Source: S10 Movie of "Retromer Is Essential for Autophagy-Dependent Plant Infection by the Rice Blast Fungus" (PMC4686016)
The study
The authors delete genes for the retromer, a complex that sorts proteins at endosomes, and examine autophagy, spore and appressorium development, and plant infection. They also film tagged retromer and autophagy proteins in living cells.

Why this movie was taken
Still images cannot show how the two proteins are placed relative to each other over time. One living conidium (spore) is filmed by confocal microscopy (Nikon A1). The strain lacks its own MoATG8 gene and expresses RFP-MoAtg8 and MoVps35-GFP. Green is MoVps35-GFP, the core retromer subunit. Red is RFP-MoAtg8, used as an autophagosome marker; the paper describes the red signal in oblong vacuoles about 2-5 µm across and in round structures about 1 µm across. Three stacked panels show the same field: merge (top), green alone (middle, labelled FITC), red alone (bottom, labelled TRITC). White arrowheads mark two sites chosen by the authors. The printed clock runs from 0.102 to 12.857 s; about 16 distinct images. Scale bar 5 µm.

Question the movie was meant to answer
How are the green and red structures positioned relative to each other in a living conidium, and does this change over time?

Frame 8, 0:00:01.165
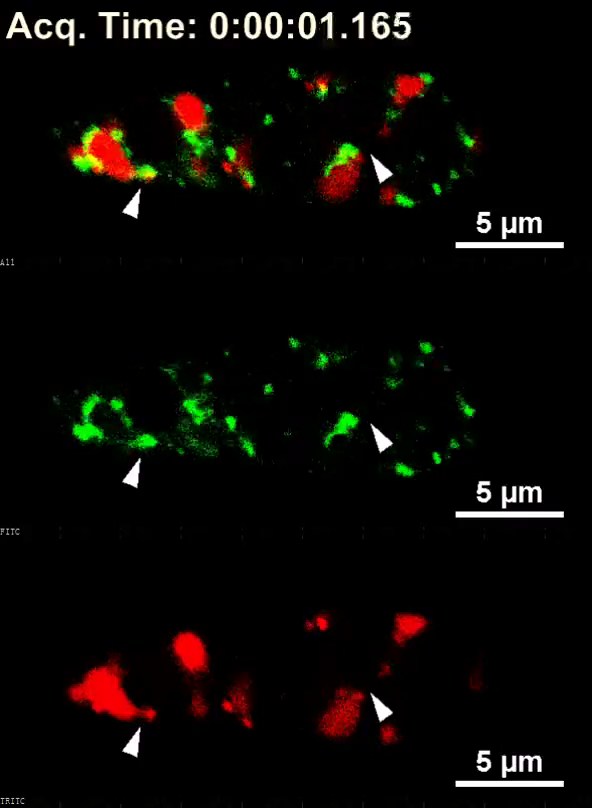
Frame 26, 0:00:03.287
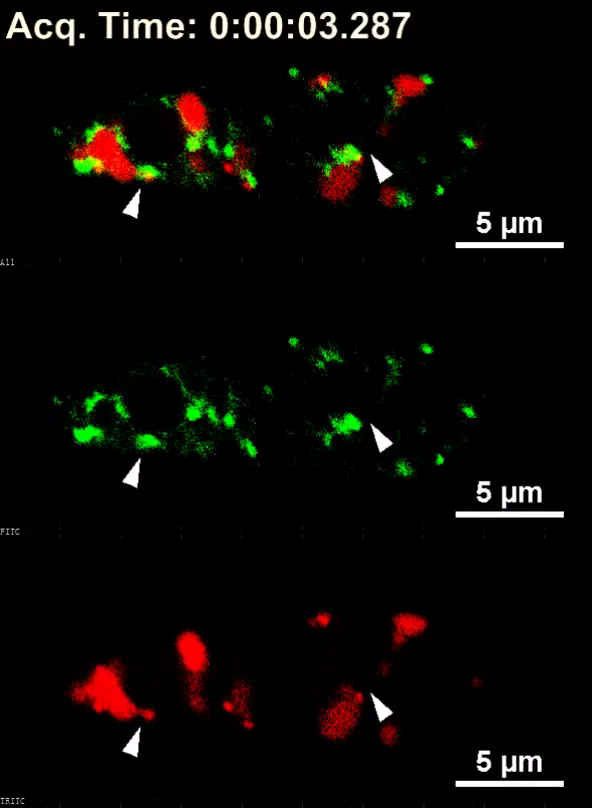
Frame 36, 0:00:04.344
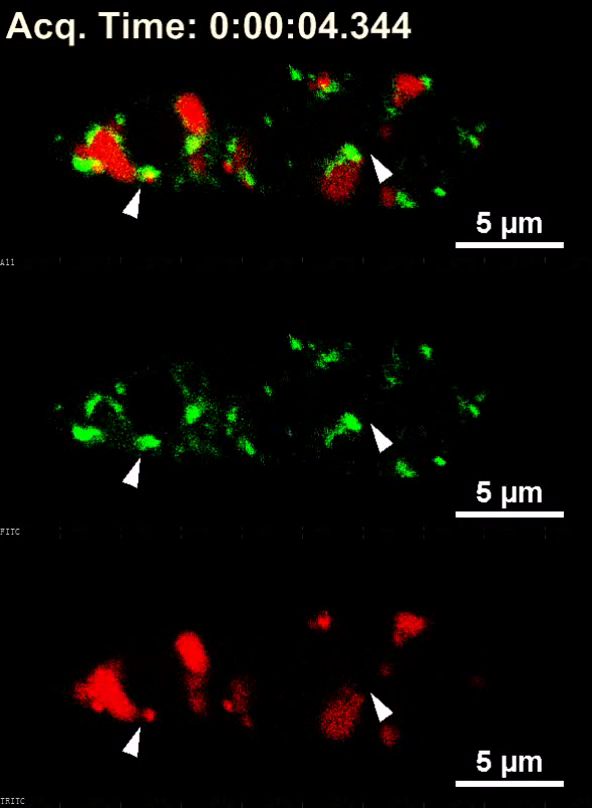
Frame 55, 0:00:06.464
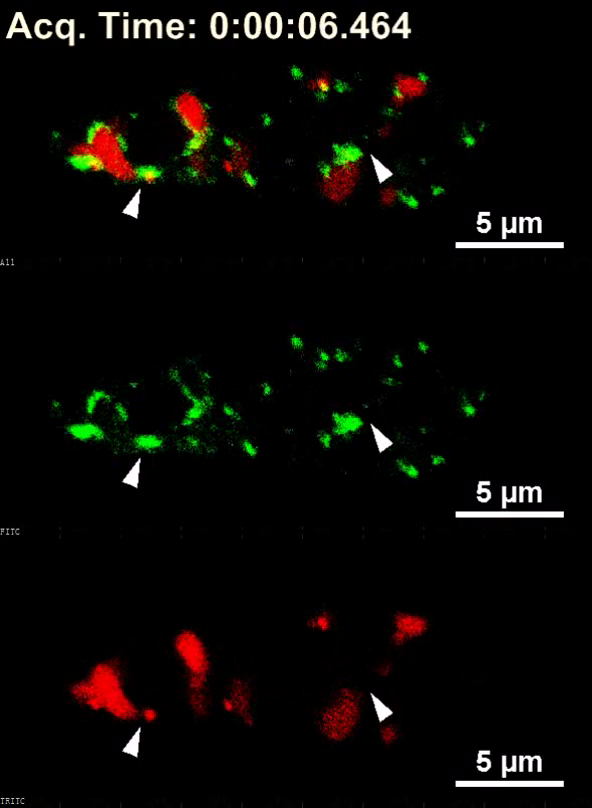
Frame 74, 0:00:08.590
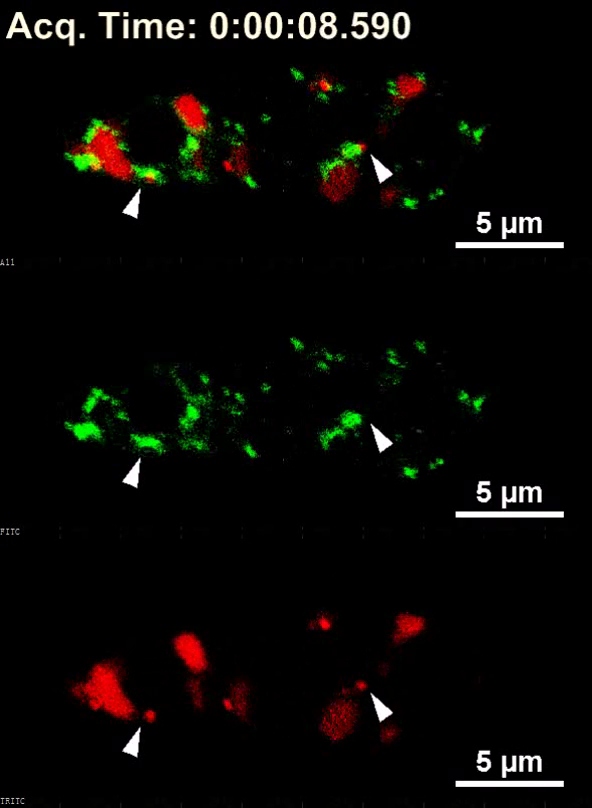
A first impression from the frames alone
A narrow Atg8 neck is lost within about two seconds while MoVps35 covers the junction and the knob stays in place. Seen: through 3.3 s the knob is joined to the large body by a weaker Atg8-bearing neck. The neck is much dimmer at 4.3 s and a dark gap is visible at 5.4 s and later. The knob hardly moves and stays bright, so general RFP fading does not explain the selective loss. A MoVps35 patch lies over the junction before, during and after. Known: in yeast, retromer subunits join Atg18 in a complex that cuts vacuole and endosome membranes (PMC9108610). Inference: this may be a small compartment dividing from an Atg8-filled vacuole at a retromer-marked neck. That role would differ from contact with a forming autophagosome. A neck that thins below detection or leaves the optical section would look the same.

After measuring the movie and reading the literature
Small Atg8 spot separates beside retromer patch
At one site in one fungal spore, the faint bridge between a small Atg8-labelled knob and a larger Atg8-filled body dims within a few seconds beside a retromer patch; the paper already shows this separation, and whether a membrane was cut is untested.

What cannot be tested comes first. There is no depth series, membrane marker, exchange test or neck count with and without MoVps35, so neither cutting nor a retromer role can be decided. The finding is one event at one site in one conidium.

At the tapered end a large RFP-MoAtg8 body carries a small knob joined by a dimmer bridge. Across 13 distinct images the bridge holds at 0.55-0.67 of the knob's brightness to 3.3 s, then drops to 0.29 at 4.3 s and 0.12 at 5.4 s, while the knob peak stays near 240. The field does not drift. The first reader's description of the red channel is right to that extent.

Several measurements go against a clean, selective loss. The bridge partly returns at 6.5 and 7.5 s (ratio up to 0.29) before a deeper gap from 8.6 s. Its ridge falls to 0.20-0.31 against a median of 0.75 for pixels of similar brightness, but a like-for-like box finds 10.6% of matched positions falling as far at 5.4 s and 60% at 7.5 s. Near-saturated display makes the knob look steadier than it is, and its area shrinks.

MoVps35-GFP adjoins the junction in every image but is centred on the knob. On the bridge itself it shows no rise; it is lowest at 5.4 s. A standing patch on a retromer-bearing endosome beside a vacuole would look the same. At the second arrow a red punctum disappears and returns without a visible neck, compatible with movement through the focal plane.

None of four other movies repeats the two-colour event. By eye an Atg8 body beads in S1 and vacuoles coalesce in the MoVps35 deletion S2, one cell each. Object counts do not clearly support the S1 impression. The direction fits yeast, where retromer-core mutants have fewer, larger vacuoles and fail to fragment them, but this is no test.

The paper already has the event. Fig 7C enlarges this site at 0.102, 3.287 and 5.401 s, and the movie legend names 'apparent dissociation' at the first arrowhead. The authors infer retrieval of Atg8. What remains is a set of timing numbers and a hypothesis borrowed from yeast CROP, at about 10%. Seen: a bridge dims beside a retromer patch. Untested: its cause.

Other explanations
1. Bridge leaves the optical section or thins below detection while still continuous: about 35%. For: partial return at 7.5 s; at the second arrow a red punctum fades by 6.5-7.5 s and is bright again at 8.6 s, compatible with movement in depth. Against: knob and body tip keep their x-y positions. Untestable in one slice.
2. Bleaching, clipped display and ordinary edge change: about 10% as sole cause. For: 10.6% of matched positions fall as far at 5.4 s and 60% at 7.5 s. Against: ridge falls to 0.20-0.31 against a median of 0.75; the knob does not fade alongside.
3. Undocking of neighbours (autophagosome or endosome from vacuole): about 35%, within the separation share. For: gap only about 0.4-0.5 µm, body tip recedes, knob shrinks; green is centred on the knob, as for a retromer-bearing endosome. Against: bridge fairly bright at first.
4. Fission not driven by retromer: about 10%. No measurement here separates it from retromer-driven fission (10%).

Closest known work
Nearest: PMC4686016 (source, opened): same event, site and movie; read as retrieval of MoAtg8, unquantified. Left as new: only the timing numbers and the untested suggestion of cutting.
PMC9108610 (opened, passages): yeast CROP, Atg18 with Vps26/29/35; retromer-core mutants have fewer, larger vacuoles and fail salt-induced fission. Same retromer core; different organism, causality tested, no Atg8 knob.
PMC11893502 (opened, passages): CROP needed to form signaling endosomes from yeast vacuole membrane; Tor1 cargo, not Atg8.
PMC12591164 (opened, passages): M. oryzae retromer delivers protease MoPrb1 to the vacuole; an alternative account of the mutant's autophagy defect.
PMC7814966 (search abstract only, not opened): MoYpt7 recruits MoVps35 to endosomes.

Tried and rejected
Drift and repeated frames were rejected as causes. Bleaching alone is disfavoured by the ridge measure but not excluded by the matched-box measure. A timed MoVps35 burst was looked for and not found; green on the bridge instead dips at 5.4 s. The second arrowed site was tried as a repeat and shows no neck. Object counts in S1 and S2 depended on threshold and did not support a clear rise in S1; in S2 the high-threshold count fell 3 to 1 but the low-threshold count ended at 4-8. Late in S1 the lower cell fills with diffuse red, so stress is possible there.

